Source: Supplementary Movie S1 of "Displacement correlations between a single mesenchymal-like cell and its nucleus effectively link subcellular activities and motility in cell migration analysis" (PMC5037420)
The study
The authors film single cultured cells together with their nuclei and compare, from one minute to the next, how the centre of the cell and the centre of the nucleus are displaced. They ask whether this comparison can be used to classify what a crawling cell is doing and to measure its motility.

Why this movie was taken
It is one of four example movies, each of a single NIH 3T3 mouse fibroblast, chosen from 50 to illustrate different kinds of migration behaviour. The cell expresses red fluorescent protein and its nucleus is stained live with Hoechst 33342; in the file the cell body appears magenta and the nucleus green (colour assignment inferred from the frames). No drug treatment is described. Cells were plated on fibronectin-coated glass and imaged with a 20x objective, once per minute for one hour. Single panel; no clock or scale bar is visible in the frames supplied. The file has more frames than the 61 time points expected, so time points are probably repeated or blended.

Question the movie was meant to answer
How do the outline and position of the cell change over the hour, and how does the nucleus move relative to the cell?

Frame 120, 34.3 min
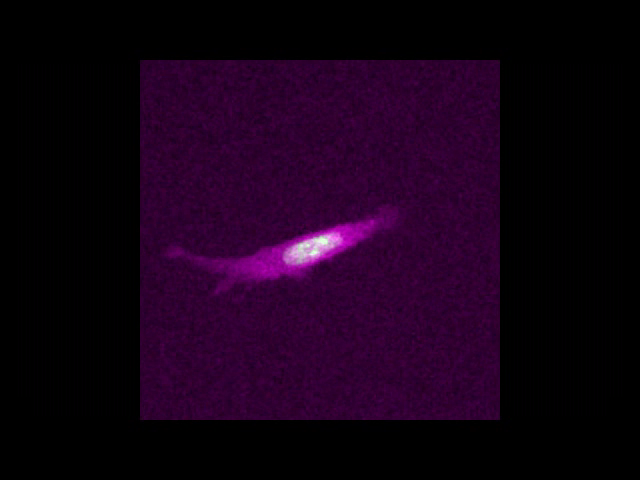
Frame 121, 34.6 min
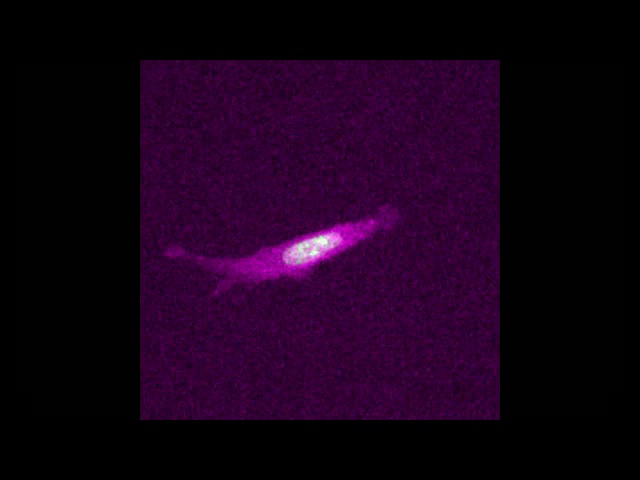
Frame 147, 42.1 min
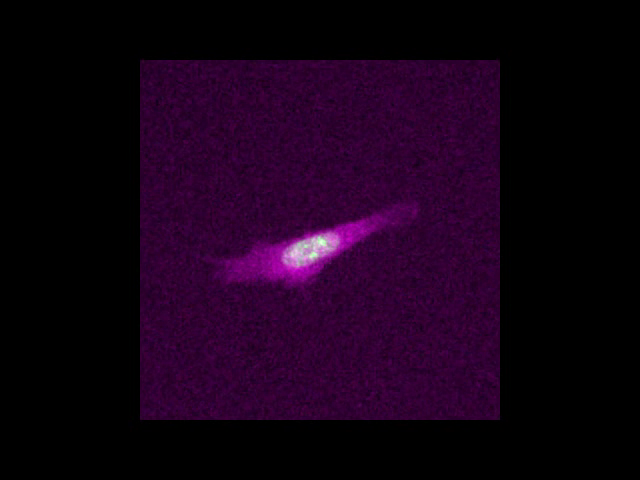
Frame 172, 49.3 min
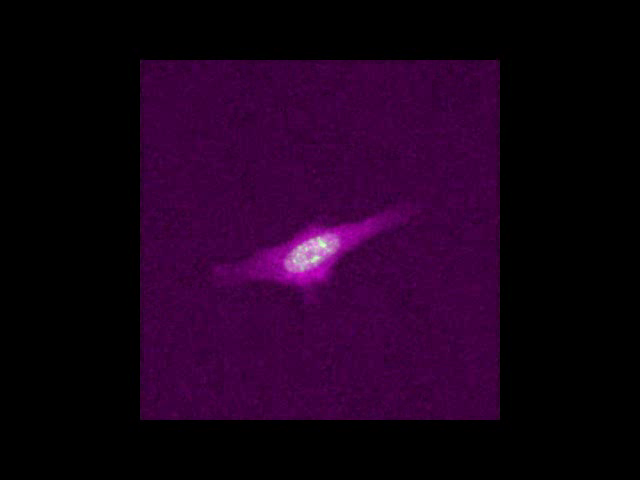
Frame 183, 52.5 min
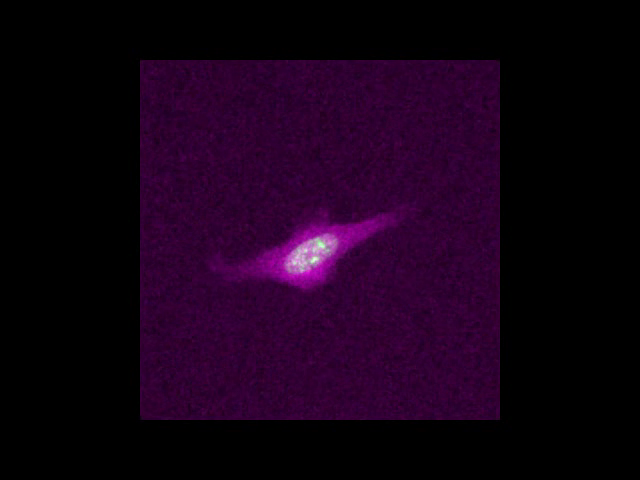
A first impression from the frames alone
The rebuilt fork ends close to where the earlier tip and spur stood. Around 34 min the front has two ends: a narrow tip with a small swelling and a spur to one side. Both are lost by about 45 min. By 60 min the cell has a fork again. By eye, its far lobe lies close to the old tip and its side lobe close to the old spur. The notes call this a new fork and do not compare it with the earlier outline. One explanation is that adhesions, retraction fibres or altered fibronectin left by the first front made those spots easier to protrude into again, a local memory of the cell's footprint. Cells are known to leave retraction fibres and to remodel fibronectin, but their involvement here is inference. A fork at 56.5 min had its nearer lobe elsewhere, so the match emerges only after that lobe fails. One cell and two sites could match by chance.

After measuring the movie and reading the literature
Crawling cell re-extends where it had pulled back
In one filmed mouse fibroblast, a forked front that had pulled back was pushed out again along nearly the same line about a quarter of an hour later, but the movie cannot tell whether a mark on the glass, the cell's own unchanged shape, or chance is responsible.

What fails or is missing comes first. No label shows membrane, adhesions or fibronectin, and S1 has no fixed landmark, so a mark on the glass cannot be tested. In the other four movies there is no sharp re-use of old ground (0 of 4); S4 avoids it, S3 partly does, S2 shows no preference, and S5 re-covers ground mainly while walking back. Even in S1 the general rate is not raised, and close to the edge old ground is slightly disfavoured (0.81, CI 0.45-0.95). Only 4 of 13 time windows put more than half their new area on old ground.

What is seen is one event in one cell. The fibroblast's front, with a long narrow lobe and a side spur, withdraws by about 43 min and re-extends by 58-60 min. The long lobe follows its earlier line but stops 10-17 pixels short of the 34 min tip, and lies closer to the 20-24 min tip. The spur site was already filled again at 46-48 min, so the original account is only partly right. The far site was truly without detectable signal: -0.3 +/- 0.6 grey levels over 43-54 min against +33 before, while the same measure found a thin bead there at 11-14 min. Of new front area 92% (723 of 788 pixels) fell on the older footprint, dropping to about 0.22 after rotation by 20 degrees. That null was chosen afterwards.

Does the site belong to the glass or to the cell? The return is not fixed to the nucleus: overlap is 0.61 in the image frame against 0.08 in the nuclear frame for the 20-24 min outlines. Yet when the old outlines move with the whole cell's centre and axis, overlap is as good or better (30-37 min: 0.67 against 0.49), though this frame includes the front itself. The cell's axis hardly changed, so an elongated cell re-forming its front at the same pole is enough. I put that at 40%, a cue on the glass at 35%, chance 20%, drift 5%. All causes are inference.

The source paper draws the overlap in Fig. 2 without commenting on it in the passages I read; Figs 1, 3, 4, 5 and S1 add no outlines of this cell. Footprint memory is known for MDCK cells, and protrusion over deposited exosomes for HT1080 cells. What remains is one unlabelled example of a known kind, of modest interest, to be tested by adhesion and membrane imaging in many cells.

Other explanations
(1) Local cue on the glass (thin retraction fibre, adhesions, vesicles, altered fibronectin, or an uneven coating that was already there): about 35%. For: the image frame beats the nuclear frame clearly (IoU, 20-24 min outlines 0.61 against 0.08; 30-37 min 0.49 against 0.31 translated and 0.10 with rotation; the nuclear transform was checked, nucleus IoU 0.20 raw, 0.75 moved); the 20 and 60 min tips agree within about 2 px while the nucleus moved 35 px; a bead lay on this line at 11-14 min. Against: no residue at 43-54 min (though cytosolic RFP at 20x would miss a submicron fibre), cell frame fits equally (43), no preference in S2-S4 (18, 25), 4-8 px hazard in S1 below 1 (18). For 34 and 60 min the tip bearing from the nucleus is the same (-1.7, -1.3 degrees). (2) Chance in an elongated cell with few directions open, picked after the fact: about 20%. For: one event; the front grew elsewhere at 45-55 min; 4 of 13 windows. Against: rotation null (16). (3) Stage drift, gain or splicing: about 5%. Gain and background vary strongly late (1, 3), so masks were noise-scaled. S3 debris stayed within about 3 px (19), but S1 drift itself is unmeasured.

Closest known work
Nearest, PMC8257581 (opened): MDCK cells on patterned fibronectin leave footprints (deposited fibronectin, laminin) and turn back at the edge of visited ground; tested with conditioned substrates. Same: own visited ground favoured. Differs: whole-cell reversals over hours, not a retracted fibroblast fork re-extending in minutes. PMC7190671 (opened): HT1080 cells extend leading protrusions toward and over labelled exosome deposits. Differs: deposit seen, no retract-and-return. PMC10431708 (opened): fibroblast retraction-fibre tracks guide cancer cells. Only listing text seen in a check: PMC7614879 (retraction fibres give memory of interphase shape in division) and PMC4167701 (filopodial adhesions mature with local lamellipodial cycles). Left as new: only one example of a two-ended front returning on a minute scale, with cause unknown. Nine open-literature searches do not prove absence.

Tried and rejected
Strict threshold lost faint late lobes; replaced by a noise-scaled mask (4). Residual fibre at 43-54 min: none found (10, 34). General memory by hazard (18) and rotation (25): not supported, and reversed in S4 and partly S3; 4-8 px in S1 also below 1. Nuclear frame (40): rejected as the frame of the return, but whole-cell frame (43) fits as well as or better than the image frame, so my earlier preference for a cue on the glass (50%) is withdrawn. S5 enrichment: confounded by return travel. Direct registration in S1: impossible. The lobe at about 57 min overlaps a tiny 32-34 min patch; too faint to use.

